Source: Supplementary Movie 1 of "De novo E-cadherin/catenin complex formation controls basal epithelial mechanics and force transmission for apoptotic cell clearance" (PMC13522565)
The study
The authors image living early zebrafish embryos to ask how the outer surface epithelium (enveloping layer, EVL) clears apoptotic cells, and what cell adhesion proteins do in this process.

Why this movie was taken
It is part of the basic description of the epithelium. The embryo is most likely from the Tg(actb2:Lifeact-GFP) line, in which Lifeact-GFP (shown in grey) reports F-actin; no perturbation is indicated. Images are probably maximum projections of super-resolution 3D SIM stacks, made separately for basal and apical regions. One view is shown at a time: the first frame is labelled EVL BASAL (0 sec) and the last EVL APICAL (28 sec). Whether the clock restarts between views, and whether both show exactly the same cells, is unsure. The bar's length is not stated for the movie (10 µm in the related figure).

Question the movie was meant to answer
How is F-actin arranged at the basal and apical sides of the epithelium, and how does it change over time at each?

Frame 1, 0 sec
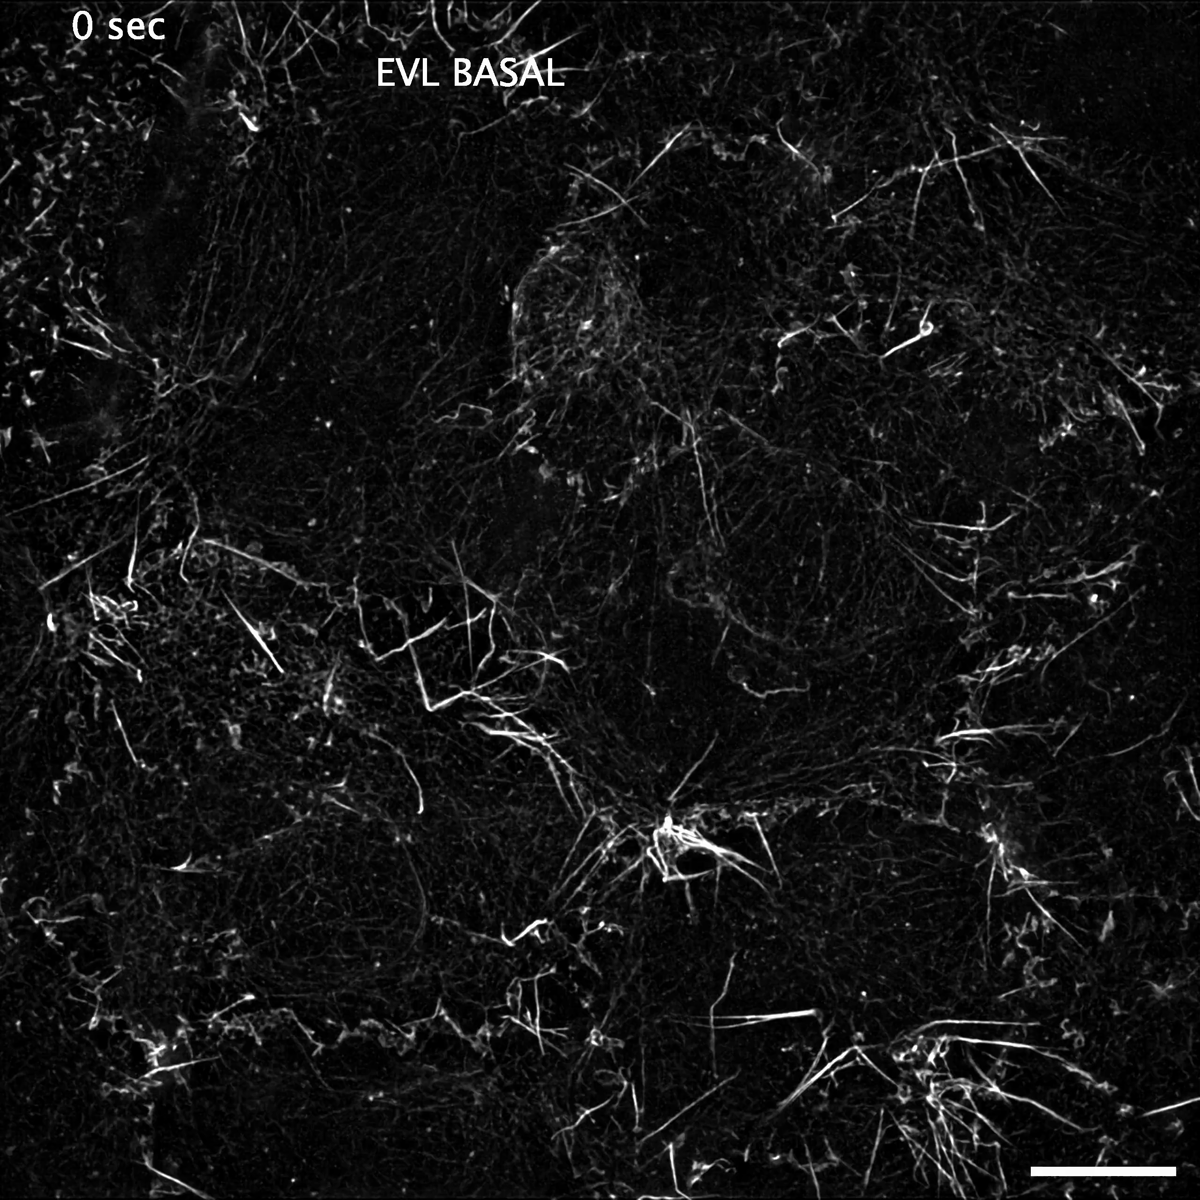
The enveloping layer (EVL) is a one-cell-thick sheet of flat, tightly joined cells that covers the early zebrafish embryo. Its apical face meets the outside, while its basal face looks onto the deep cells and the fluid between them, where apoptotic cells and debris must be caught and engulfed. Both jobs depend on actin: cortex and junctional actin hold the sheet together under tension, and branched or bundled filaments push out protrusions. Lifeact-GFP marks this F-actin, and the movie asks how it is organised and how fast it turns over at each face, apparently without perturbation.

At the basal face, the cells carry two kinds of actin. A faint, fine meshwork spans each cell, in places aligned into sweeping, parallel filaments that are probably cortical. Much brighter, straight bundles gather along cell borders and fan out from points where cells appear to meet, reaching beneath the cell bodies. Their tapered, radiating form suggests filopodia-like protrusions. In wild-type gastrulae, EVL cells do extend basal protrusions, which lie against the underside of neighbouring EVL cells [PMC2700972], so these bundles may grip neighbours as well as explore. Anchored bundles or deep-cell protrusions could look similar in a projection. Wavy, broken actin lines trace other borders. No clearly engulfed corpse is evident; whether the bundles extend, sweep or stay fixed needs later frames.

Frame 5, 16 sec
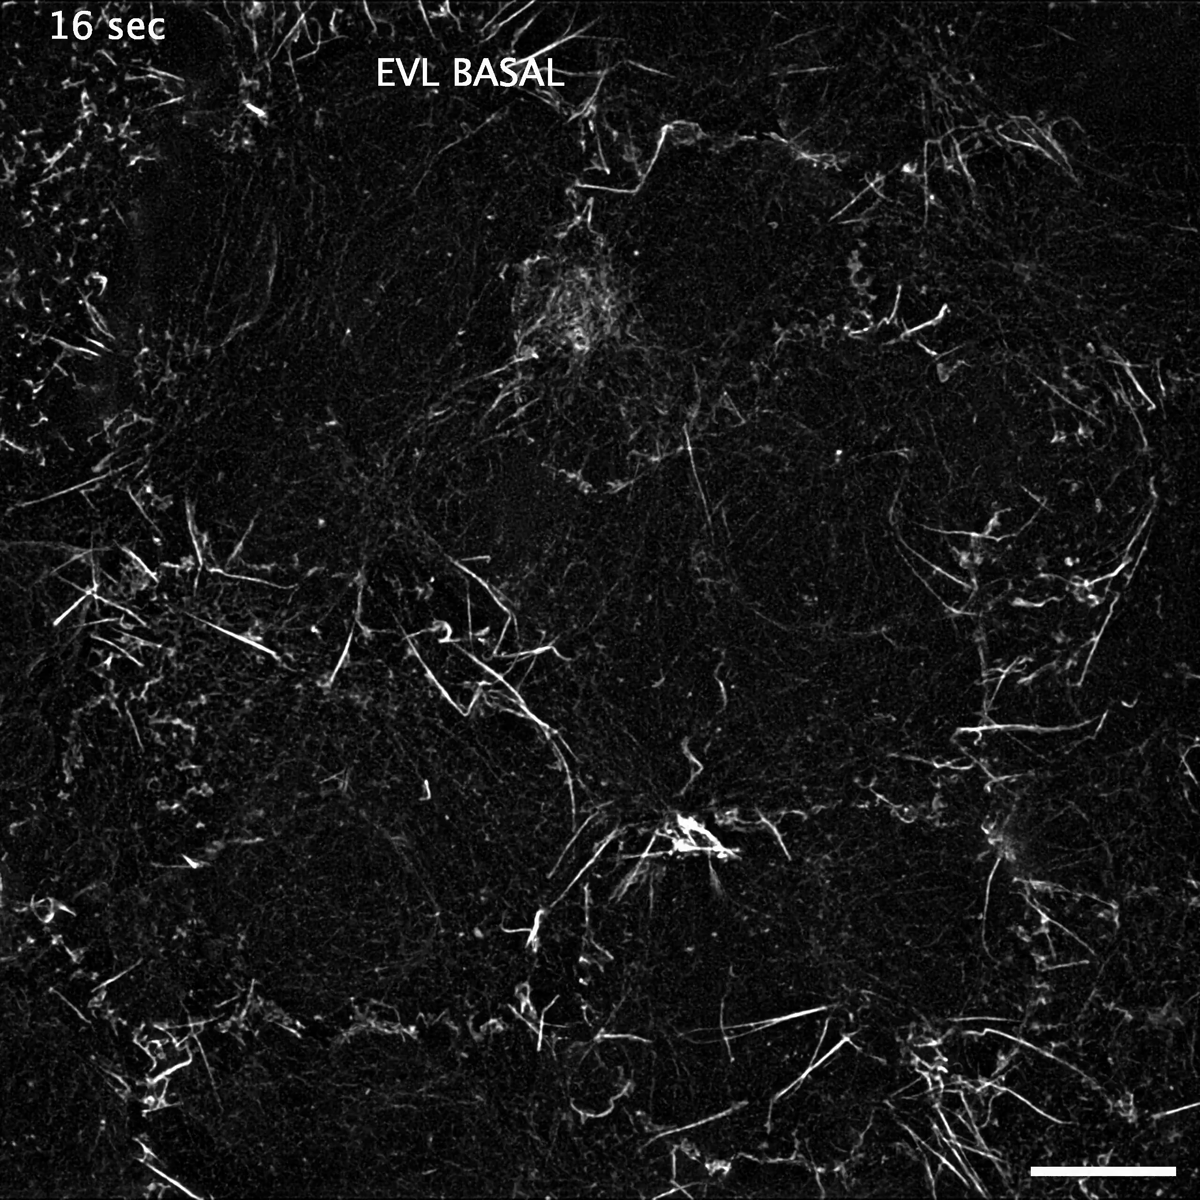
The EVL cells are rebuilding and moving their basal actin bundles within seconds, while the borders and meeting points that bear them stay put. At the bright meeting point, the wide fan closes into a denser cluster, and along the adjoining border several splayed bundles draw together into longer, smoother curves, probably by sliding and cross-linking. Other bundles tilt, and one straight bundle bends into a hook. Within a cell body, a long curved filament shrinks to a short curled remnant, whereas near another border a long bundle becomes prominent step by step.

This mix of swinging, bending and length change favours flexible, filopodia-like protrusions over stable stress fibres, though some apparent shortening could be tilt hidden by projection, and deep-cell origin remains possible. Such movement would let the cells sample the basal space, but no corpse contact or uptake is evident. The fine meshwork also rearranges; its overall dimming may be bleaching rather than actin loss.

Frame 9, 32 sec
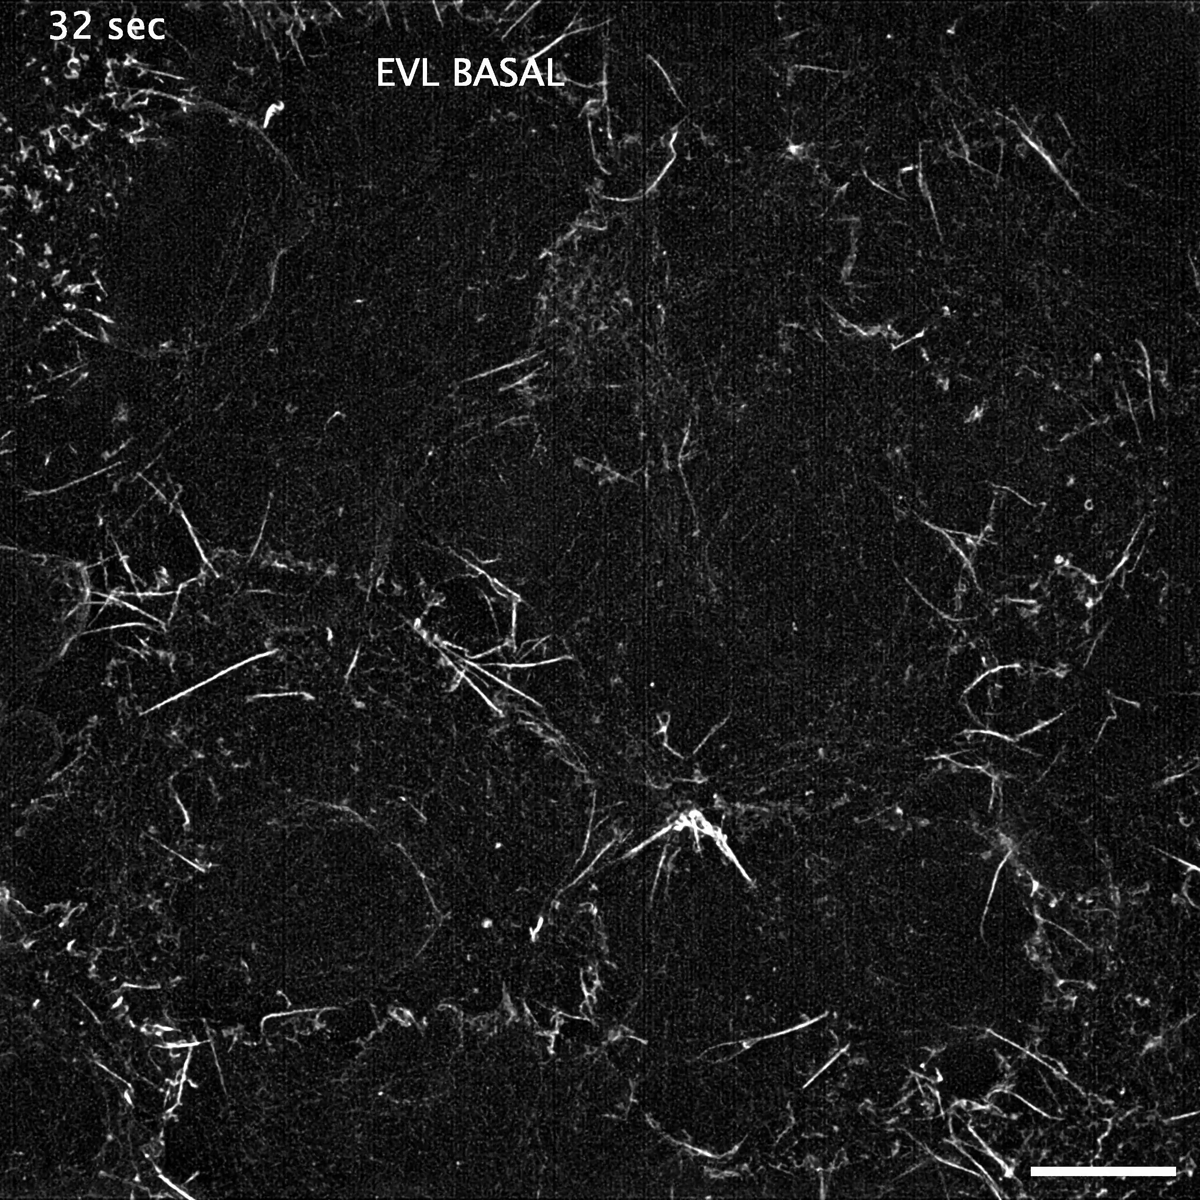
The EVL cells keep re-sorting their basal bundles, and the earlier gathering was only temporary. At the bright meeting point, the compact cluster reopens into a few thick, splayed spikes, while the hooked bundle beside it breaks into separate zigzag pieces. Along the adjoining border, the long smooth curve loosens. One bundle in the neighbouring cell swings past horizontal to the opposite tilt, roughly about one end; its brief shortening and return suggest it dipped out of the projected depth. A pivoting, near-rigid rod is what a filopodium with a fixed base would give; filopodia in other cells do sweep, twist and buckle in this way [PMC8960877].

Smooth actin arcs also sharpen around rounded, mesh-poor areas in this cell and another. In the second cell the arc now runs most of the way round, but neither outline shrinks, so they do not show engulfment. They probably outline deep cells pressing from beneath, or an EVL nucleus; a slight focus shift could expose them. At the field edge a much smaller rounded outline appears, perhaps a bleb, a cell tip or a corpse. The dense mesh patch near the upper border fades to about half its contrast, through disassembly, bleaching or that same shift.

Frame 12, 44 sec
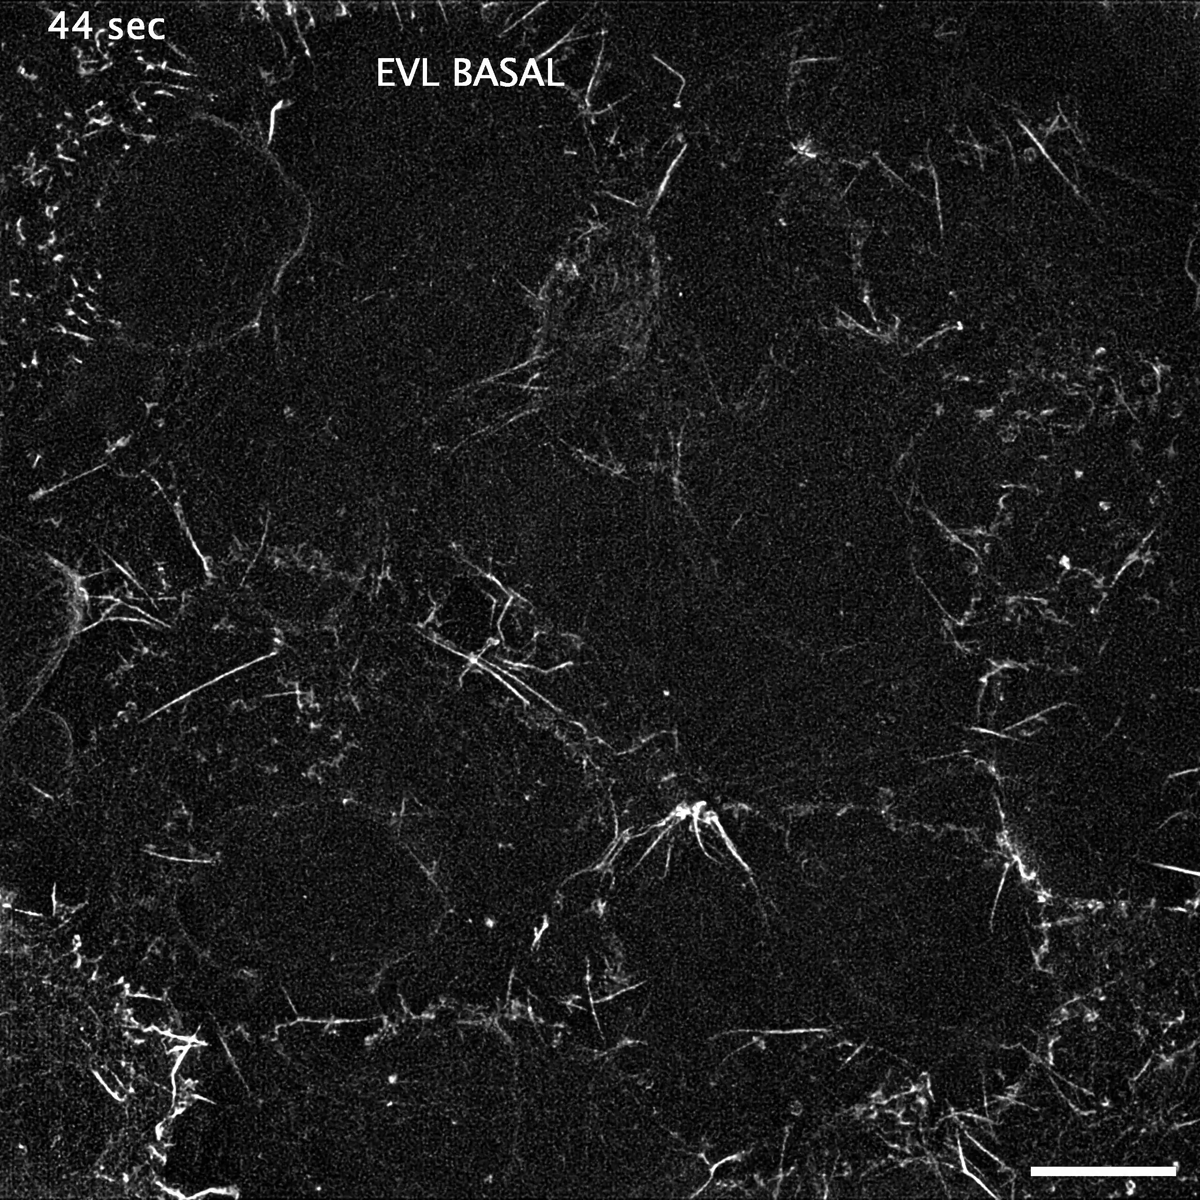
The EVL cells now combine very fast and surprisingly steady basal actin. At the bright meeting point, the few thick spikes loosen into several thinner, curved ones that still share one root, as if cross-linked bundles were unzipping. The bundle that had pivoted now holds its tilt and length throughout, so its sweep was a brief episode; it may have anchored. A shorter bundle beside it breaks up into small tufts. Along several borders, actin now reads as a thin continuous line, probably junctional actin entering the projected depth.

The faint arcs now form nearly complete ovals in two cells, about 15-20 µm across if the bar is 10 µm, and neither has shrunk. An arc at the field edge brightens, with bundles radiating from it. Broad, non-shrinking outlines fit whole deep cells pressed against the sheet better than phagocytic cups, though an EVL nucleus remains possible. The small rounded outline beside the edge arc, some 6 µm across, also sharpens; it is near corpse size, but part lies outside the view and nothing marks it as dying. The mesh patch stays at roughly half its 16-second contrast, but now reads as a rounded swirl bounded by a smooth line. No uptake is evident.

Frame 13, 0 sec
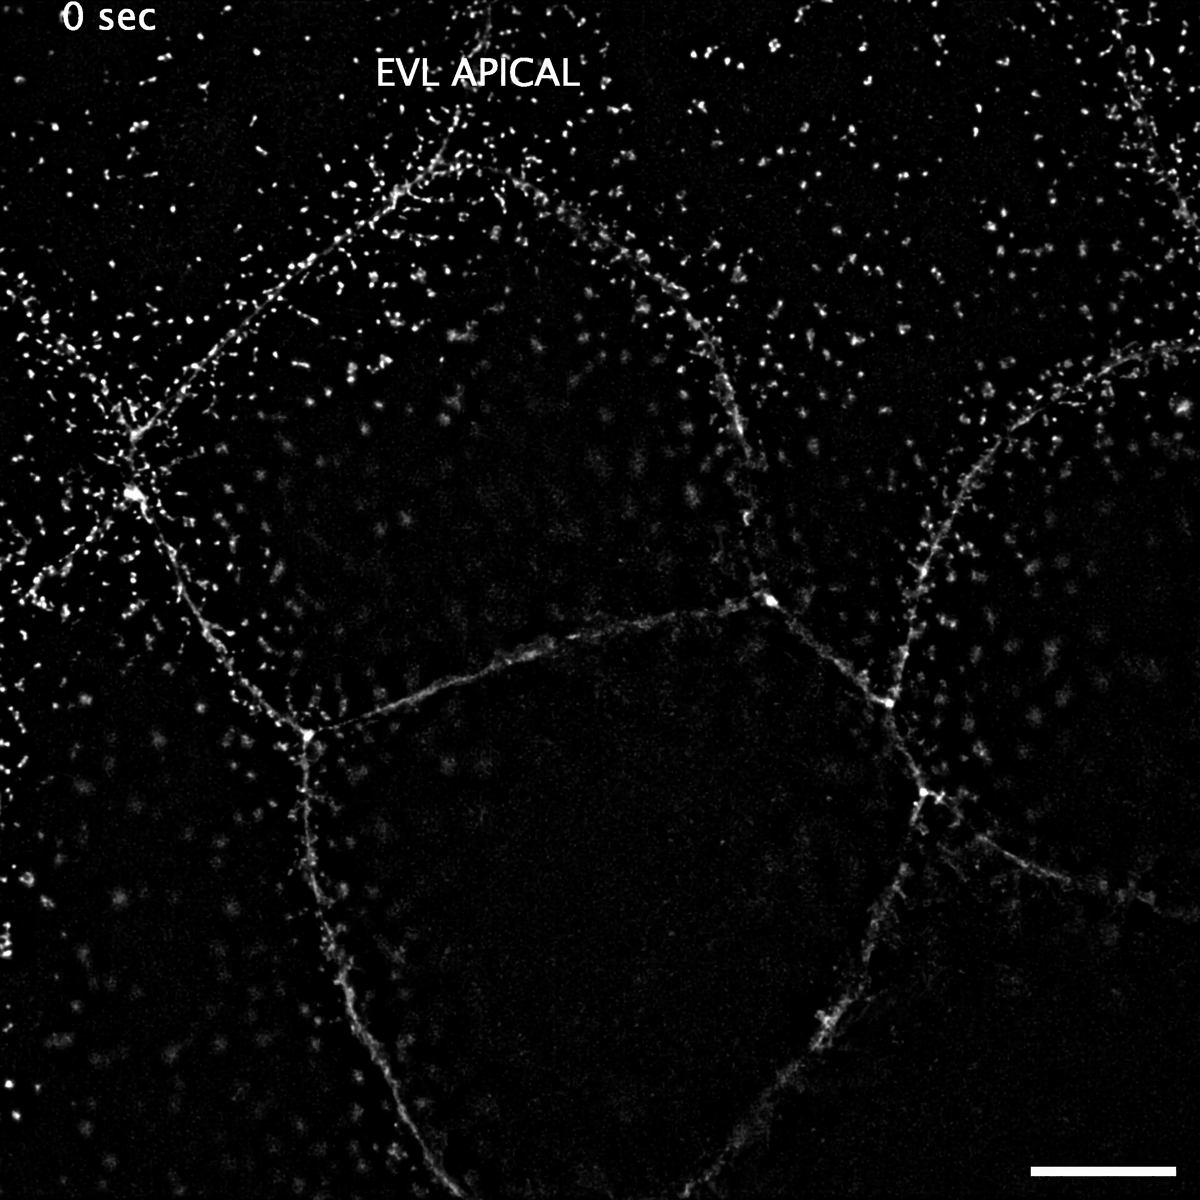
The view has moved to the apical face and the clock has restarted, so this is a difference between the two sides of the EVL, not a change over time. Here F-actin forms two systems: thin, nearly continuous lines that outline large polygonal cells, brightest where three cells meet, and many separate puncta scattered over the cell surfaces. The lines are probably the junctional actin that holds the sheet under tension. The puncta are probably short protrusions seen end-on: apical F-actin puncta are known in the EVL from mid-epiboly, contain the branching Arp2/3 complex, and precede the microridges of later skin [PMC6704121]. Near some borders they crowd together or join into short rows, but endocytic actin patches could look similar.

The long, splayed basal bundles have no clear apical counterpart, which fits protrusions specialised for the inner space. Puncta blur and fade toward the central cells, partly because the curved surface leaves focus. That blur hides whether cell centres are truly barer, as electron microscopy suggests for EVL protrusions a few hours later [PMC6704121]. The borders do not clearly match the basal view, so these may be different cells.

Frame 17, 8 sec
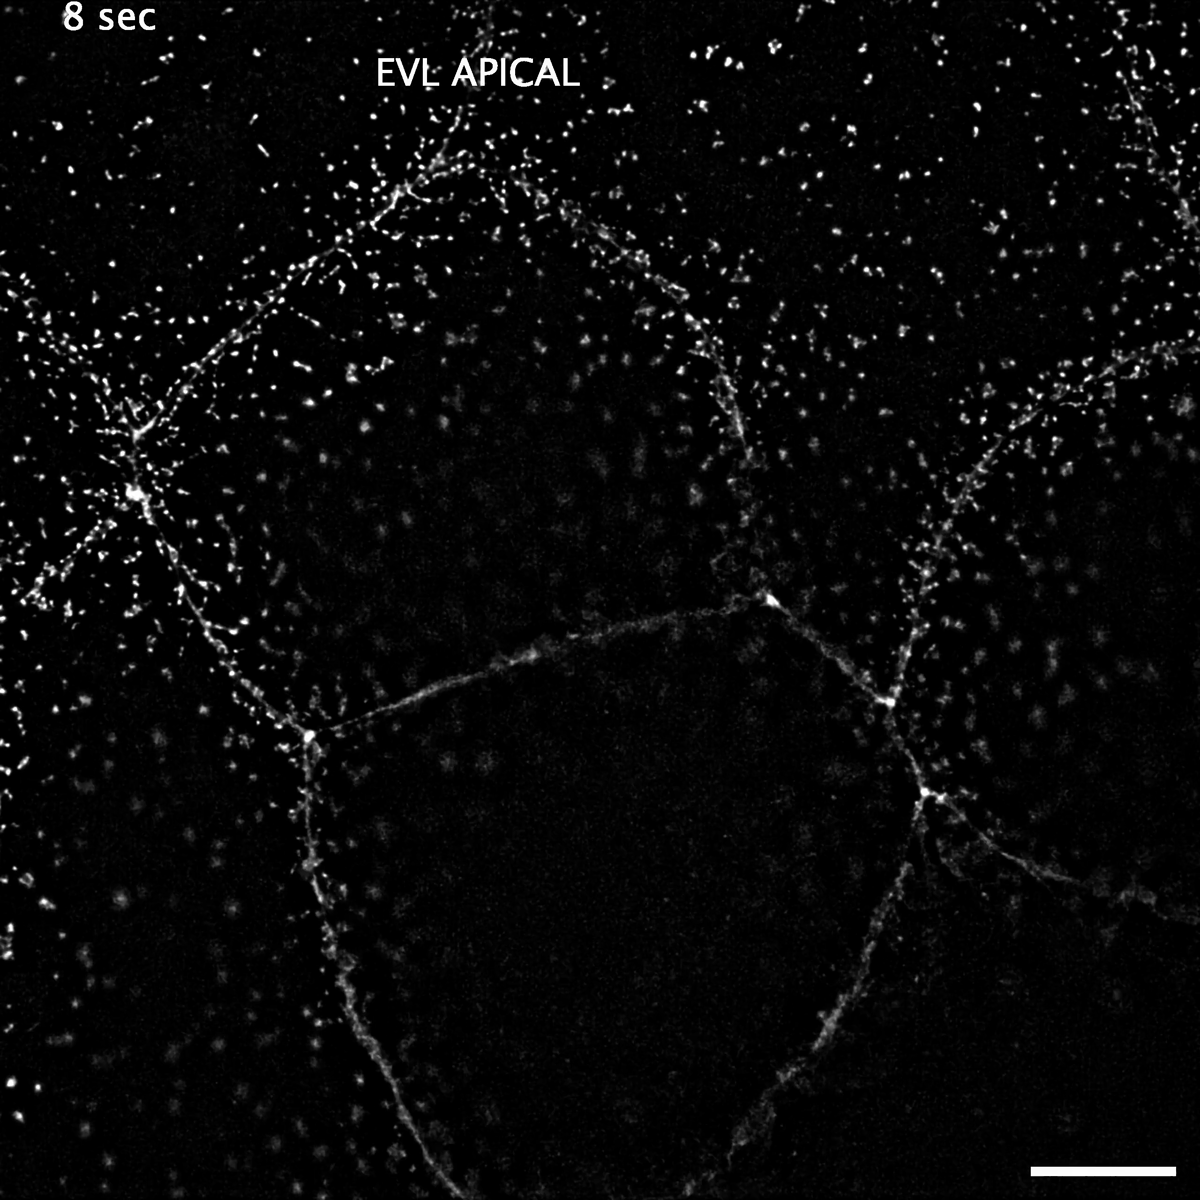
The EVL cells keep their apical actin largely in place over 8 seconds, in contrast to the wholesale regrouping of basal bundles within similar times. Junctional lines and the bright points where cells meet persist, and in the sharply focused cells nearly nine in ten puncta can be followed, with only small shifts or changes of shape; the rest are lost while others appear. Endocytic actin patches last about twenty seconds in yeast [PMC6977972], so if these were such patches a larger share should have vanished; their persistence favours short, anchored protrusions, though this interval is brief. Stable position does not mean inert actin, since filaments can turn over inside a protrusion of constant form.

The most visible reshaping lies along borders of the dimmer central cells. A bright knot on one border flattens and the fine spikes beside it fade. Near a neighbouring meeting point, wispy actin reshapes, a thin spike shows briefly within it, and a gap in the border fills to a continuous line. These may be junction-associated actin or deeper lateral protrusions, but a slow focus change could contribute.

